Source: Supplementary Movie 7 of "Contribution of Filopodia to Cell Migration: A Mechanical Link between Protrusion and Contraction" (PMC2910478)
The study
The authors film live B16F1 mouse melanoma cells expressing pairs of fluorescently tagged actin-binding proteins, to relate the behaviour of filopodia to the leading edge and to cell movement. They use "filopodia" for all peripheral actin bundles, including those embedded in the lamellipodium. They call filopodia "stationary" if perpendicular to the leading edge and not moving sideways along it, and "lateral" if they do.

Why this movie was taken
To examine myosin II and stationary filopodia in a cell chosen for its large, fan-shaped lamellipodium and broad transition zone (the region between lamellipodium and lamella). The cell is untreated, on glass coated with 5 µg/ml laminin. Left: mCherry-T-plastin (an actin cross-linking protein). Middle: myosin II-GFP. Right: merge, T-plastin red, myosin II green. Fluorescence microscopy, 100× oil objective, one frame every 30 s, 60 frames. No clock or scale bar is visible in the frames supplied.

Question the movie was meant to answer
Where is myosin II relative to the filopodia, and how do the filopodia and leading edge behave over time?

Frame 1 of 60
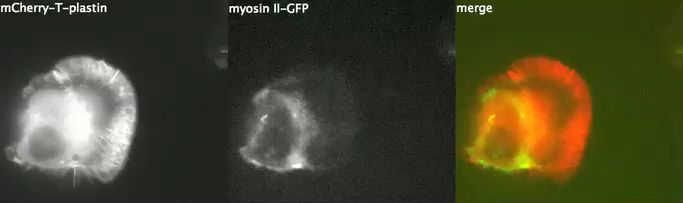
This melanoma cell is polarised for crawling, with a broad lamellipodium fanned out on one side and the cell body, with its nucleus, at the other. In such cells generally, actin polymerises against the front membrane, Arp2/3 branches the network, and the meshwork flows rearward as it turns over. T-plastin cross-links actin filaments, so it marks both meshwork and parallel bundles. Myosin II filaments usually assemble further back, where they pull on actin, gather it into contractile arrays and help draw the body and rear forward.

Here T-plastin fills the peripheral band, and within it roughly radial bundles stand out, including one straight filopodium that crosses most of the band and barely passes the edge. It lies perpendicular to the front, as a stationary filopodium should, but only later frames can show whether it drifts sideways. Behind the band, T-plastin drops in what is probably the transition zone; the very bright body partly reflects cell thickness.

Myosin II is already segregated from the front: it rims the cell body, strongest along the rear and flank margins, with only a faint haze reaching forward and no visible enrichment along the filopodia. The movie will test whether myosin II meets the filopodial bases as the edge advances.

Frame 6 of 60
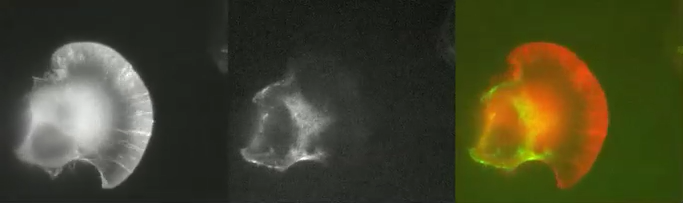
The cell is protruding: its lamellipodium moves outward smoothly and widens into a crescent while the body lags, so over these 2.5 minutes the front gains ground mainly by actin assembly. The straight filopodium from the first frame fades within about a minute, too soon to test as stationary. New bundles become distinct along the opposite side of the fan, and several persist from about frame 3. They stay roughly perpendicular to the edge, drift little sideways and advance with it, with roots reaching into the transition zone. That fits stationary filopodia, probably lengthening at their tips as the surrounding meshwork grows.

Myosin II stays out of the lamellipodium, but its zone ahead of the nucleus broadens into a wedge pointing toward the filopodial roots, without clearly overlapping them. It probably assembles on older actin left behind by the advancing front. Myosin II also lines part of the flank that curves inward between fan and body, where contraction may be pulling the unsupported edge into an arc.

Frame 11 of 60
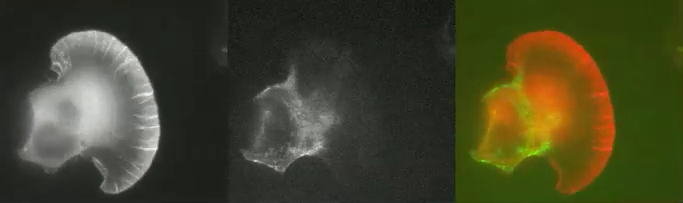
The lamellipodium is reorganising part of its meshwork into bundles while it keeps protruding, mostly along its upper shoulder. There T-plastin starts out patchy; within 30 to 60 seconds straight filopodia appear, one spanning most of the band before partly fading by the end. Filaments in the existing network are probably converging and being cross-linked, although a settling ruffle could also contribute to the patches. At mid-front one filopodium holds nearly the same place along the edge for all 2.5 minutes and moves forward with it, which strengthens the case for stationary filopodia that lengthen at their tips. The neighbour below it begins to drift toward it.

In the fan's upper inner corner by the body, bundles bend and fold, perhaps where protruding meshwork buckles against a margin that lags.

Myosin II still stops short of the filopodia, but it is catching up: its wedge becomes more diffuse and patchy, and at mid-front its forward limit advances about twice as far as the cell edge. A spur persists at the upper inner corner, where contraction may be holding the margin inward. The rear creeps forward about half as far as the mid-front. A second T-plastin-poor region becomes distinct in the body ahead of the large round one; one is probably the nucleus, and the other could be a second nucleus, a lobe or a vacuole.

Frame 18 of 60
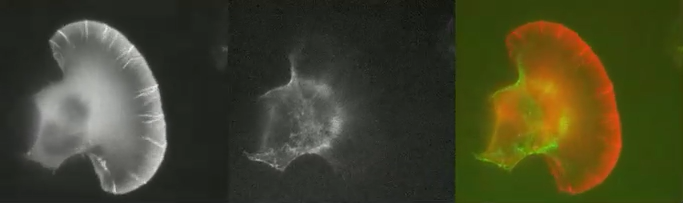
The body and the contractile zone are catching up with the leading edge. Over these 3.5 minutes the rear margin and the dark nuclear region move forward farther than the mid-front does, probably drawn by contraction. Myosin II, a diffuse wedge at the last note, fills out into a rounded territory, and by frames 17 and 18 it is brighter along that territory's convex front, parallel to the edge. Its forward limit advances more than twice as far as the cell edge. Myosin filaments are probably assembling on actin left behind by the lamellipodium, though redistribution of existing filaments would look similar. A narrower gap still separates them from the filopodial roots.

The lamellipodium advances slowly here, and its patchy T-plastin meshwork resolves into discrete straight bundles. The mid-front filopodium from the last note still holds its place, but its neighbour now slides steadily along the edge toward it, making it a lateral filopodium, and the two nearly meet by frame 18. In lamellipodia generally, such sideways flow of embedded bundles is attributed to actin assembly at the membrane (PMC7239657). Farther up, another pair joins near its tips into a V by frame 16.

The folds in the upper inner corner flatten by frame 15 and straight bundles appear nearby, while the myosin II spur persists there.

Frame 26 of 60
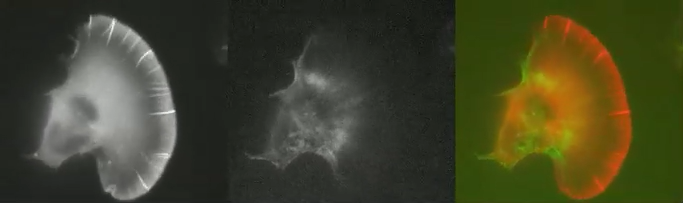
The fan is consolidating its filopodia. At mid-front the sliding filopodium reaches its stationary neighbour by about frame 20, and by frame 22 they resolve into one bright, straight filopodium that keeps its place, perpendicular to the advancing edge, through frame 26. The bundles probably zipped together from their tips, as described in fibroblasts (PMC7296148), although some may simply have disassembled. Thus a lateral filopodium can fuse into a stationary one.

Just above, another filopodium comes apart: its front fades while its root stays behind as a short fragment at frames 24 and 25. A faint myosin II streak reaches forward from the contractile zone in line with that root from frame 20, so myosin II may be pulling on it, though alignment does not show force. The bright filopodium has no such streak.

The fan's upper flank is being withdrawn: its rounded corner loses T-plastin meshwork, and a ragged, folded margin remains. The myosin II spur lengthens along this flank, and another becomes clear at the opposite inner corner, consistent with contraction trimming the sides while the front still protrudes. The rear and the nuclear region keep moving forward, somewhat less than the front.

Myosin II's bright convex border breaks into patches.

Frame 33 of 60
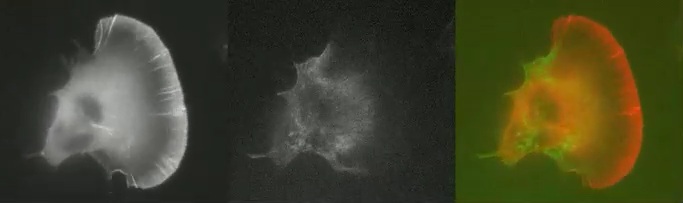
The front keeps advancing while its filopodia loosen. The bright filopodium formed by convergence holds its place, perpendicular to the edge, through frame 31, then fades within 30 to 60 seconds, leaving a faint bundle on the same line and diffuse T-plastin near its tip. Local protrusion continues meanwhile. Its filaments probably lost some cross-links or tip growth and spread back into the meshwork, though the faint bundle means it is not entirely gone. Farther up the front, bundles break up and fade; by frame 29 one leaves a short fragment behind its root, perhaps severed. Between these places, a thin bundle slides toward mid-front instead of following the edge straight out, another lateral filopodium. The filopodium nearest the upper corner tilts and folds into the withdrawing flank.

Myosin II's bright patch beside the nuclear region disperses by frame 31 into a finer, rounded territory, still behind the filopodia. Its spurs follow both side margins, and the lower lobe withdraws abruptly from frame 31, consistent with contraction narrowing the fan while the rear advances.

T-plastin spots appear ahead of the body by about frame 27, and then a streak beside the dark nuclear region, possibly small ruffles or folds; myosin II shows no matching streak.

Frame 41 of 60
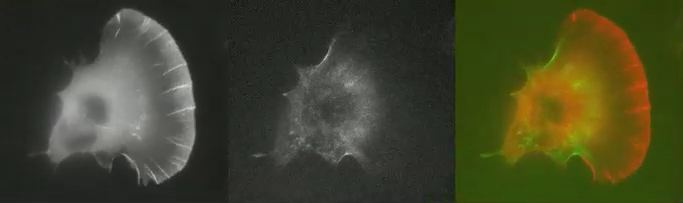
The fan is rebuilding its filopodia by convergence. Thin bundles, some of which slid toward mid-front, lean into a branched V by frames 36 to 38, then resolve into one bright filopodium by frame 41, repeating the zippering seen earlier. Just below, the faint remnant of the stationary filopodium brightens by frame 34, runs kinked for about two minutes, then straightens on nearly the same line; its loss was thus only partial. Farther up, patchy T-plastin resolves into new bundles by frame 40, while a neighbouring filopodium fades and leaves a short fragment behind its root, as if severed or left by the advancing edge.

The upper flank's folds disappear as its ragged margin becomes a smooth inward arc lined by myosin II. Another arc lines the deepening lower notch. Contractile cables probably hold both margins in tension. Around the forward nuclear region myosin II forms a patchy ring, brightest as an arc facing the fan at frames 36 to 38 and still behind the filopodial roots. From frame 39 small T-plastin puncta gather along this arc's outer rim, perhaps ventral actin foci or remnants of the lamellipodial network where myosin II takes over. Front, nuclear region and rear all move forward.

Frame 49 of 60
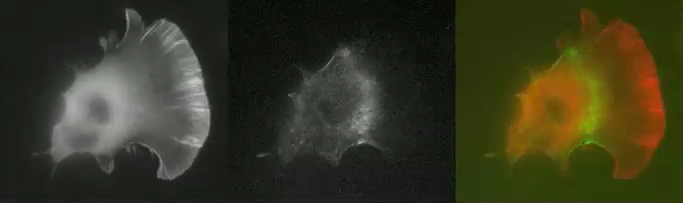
The cell is narrowing its fan and drawing its myosin II into a contractile crescent. Myosin II, a patchy ring brightest toward the fan at the last note, fills in between the nuclear region and the fan and forms a continuous band by frames 48 to 49, probably as filaments assemble or gather on actin in the transition zone. The T-plastin puncta on its outer rim lengthen into a line parallel to the leading edge by frames 43 to 44, then fade by frame 47. A gap still separates myosin II from the filopodial roots. The lower notch opens into a wide arc, and the upper corner becomes an isolated horn. A previously embedded filopodium, now bent, borders that horn, perhaps because cross-linked bundles outlast the surrounding meshwork. The upper myosin II cable has weakened by frame 49, leaving a patch at its tip.

On the upper part of the front, one filopodium flares into a wedge at its tip by frame 44, as if its filaments were splaying: zippering in reverse. The next fades, while the stationary one at mid-front holds its place through frame 46. By frame 49 many thin, closely spaced bundles occupy this region, perhaps a new round of bundling. The rear and the nuclear region almost stop while the front keeps going, so the cell stretches and the distance from myosin II to the edge grows.

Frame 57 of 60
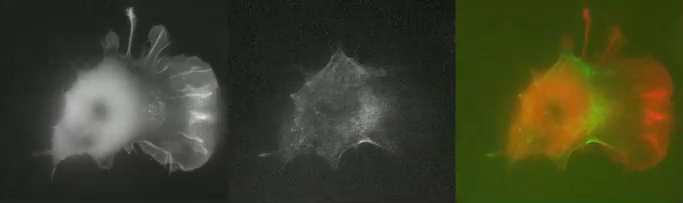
The cell is losing the upper side of its fan while the front pushes on until about frame 56, and the filopodia outlast the lamellipodium around them. The horn thins to a stalk, its tip staying in place, probably held by adhesion like a retraction fibre. Beside it, the margin withdraws between bundles, leaving a once-embedded filopodium as the straight spine of a paddle-shaped lobe. This strengthens the idea that cross-linked bundles outlast the meshwork; neighbouring bundles bend and shorten into the new shoulder.

Above mid-front, thin bundles resolve by frame 54 into a bright, straight filopodium. It slides toward mid-front along the edge about as far as it moves forward, so it is lateral despite its perpendicular posture. Below it, patches and a wedge of T-plastin suggest ruffling or splaying; there the margin turns diffuse and stops advancing by frames 56 to 57.

Myosin II's crescent shortens from its upper end and loses some contrast, while myosin II extends a streak along the retreating upper shoulder and keeps its lower cable, consistent with contraction on both flanks. T-plastin puncta appear again near its forward border from about frame 53, perhaps actin remnants or ventral foci. The nuclear region and rear barely move, so the cell stretches further.

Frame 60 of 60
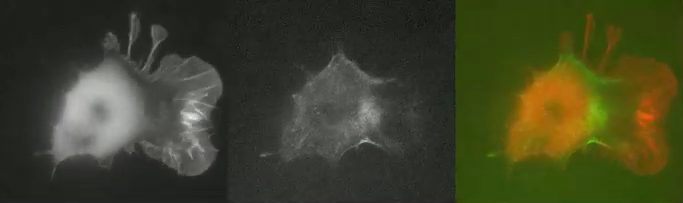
The front is failing at its middle while the lobes on either side hold or push on, so the leading edge splits in two. The already stalled mid-front margin fades and pulls back from frame 58 to frame 60, cutting a notch. Behind it, T-plastin piles into a bright, compact mass, probably meshwork that lost adhesion and folded rearward as a ruffle, so its brightness may partly reflect thickness. The bright filopodium of the last note breaks into tilted pieces by frame 59, while thin bundles now poke past the notched edge, again outlasting the lamellipodium around them. Bundles in the upper lobe stay straight and advance with it. The paddle-shaped lobe shrinks to a stalk with a flared tip.

Myosin II gathers again into a denser patch ahead of the nuclear region and sharpens its streak along the upper shoulder. Only faint haze, without distinct filaments, reaches the collapsing zone, so local contraction there is unlikely to be the direct cause, though pulling from behind could contribute. Over the whole movie myosin II is not visibly enriched along the embedded filopodia; the one alignment is the faint streak at a filopodial root around frames 20 to 25.

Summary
This melanoma cell crawls with spatially separated actin assembly and contraction. T-plastin marks the lamellipodial meshwork and its filopodia at the front, while myosin II occupies the body, the zone ahead of the nuclear region and the side margins. From 0 to 5 min the fan spreads forward at least twice as far as the rear. From about 5 to 20 min the rear and nuclear region follow, at first outrunning the mid-front, and myosin II shifts from a rim around the body to a patchy territory that closes on the edge. Some filopodia hold their place while others slide along the edge, and neighbours fuse, fade or break. After about 12 min the flanks withdraw, with myosin II lining their concave margins, consistent with contraction narrowing the fan. After about 20 min rear and nuclear region nearly stop while the front continues, so the cell stretches; by 24 min myosin II forms a continuous crescent. T-plastin puncta twice gather along the myosin border. By 29.5 min the upper flank has retracted to stalks, the mid-front is notched, and T-plastin is concentrated in a compact mass behind it, probably a folded ruffle. Traction and adhesion were not measured. The body contains two T-plastin-poor regions, so the nucleus is not certain.

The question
The movie answers partly. Myosin II stays behind the embedded filopodia and is not enriched along them, usually with a gap before their roots (frames 11, 33, 49). This fits the separation of T-plastin and myosin II reported in endothelial cells (PMC7511357). One exception stands out: at frames 20 to 25 a faint myosin II streak lines up with one filopodial root, which is left behind as that filopodium breaks up. Dim signal and haze cannot exclude sparse myosin II elsewhere. Both classes of filopodia occur on this front. One filopodium keeps almost the same line for about 20 min (frames 6 to 46), apart from a partial fade at frames 32 to 33. Others slide along the edge, one fusing with the stationary filopodium (frames 11 to 22), others moving toward mid-front (frames 24 to 37, 49 to 57). One cell cannot show that filopodia or myosin II cause these movements.

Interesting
First, T-plastin bundles outlast the meshwork around them, remaining as stalks on the upper flank by frame 60. Cross-linking or tip adhesion might protect them. I am fairly confident of the persistence, not the cause; T-plastin knockdown and imaging with an adhesion marker such as paxillin would test it.

Second, the mid-front stalls by frame 56 and collapses by frame 60 without distinct myosin II there, while lobes on either side persist. In endothelial cells T-plastin is depleted before retraction (PMC7511357); here it piles up, which suits a folding ruffle. Local adhesion loss or reduced Arp2/3 activity could start it, with pulling from behind contributing. Confidence is moderate for the pattern and low for the mechanism. Interference reflection or TIRF imaging, paxillin and Arp2/3 markers, and blebbistatin (checking for phototoxicity) could separate these.

Third, some fading filopodia leave a short fragment behind their roots (around frames 24, 29 and 41), the first in line with a myosin II streak. Severing, perhaps by cofilin, or myosin II pulling could release the root. Confidence is low: there is one aligned example, and focus or thickness could mimic gaps. Faster imaging with photoactivated actin, tagged cofilin and brighter myosin II would test it.

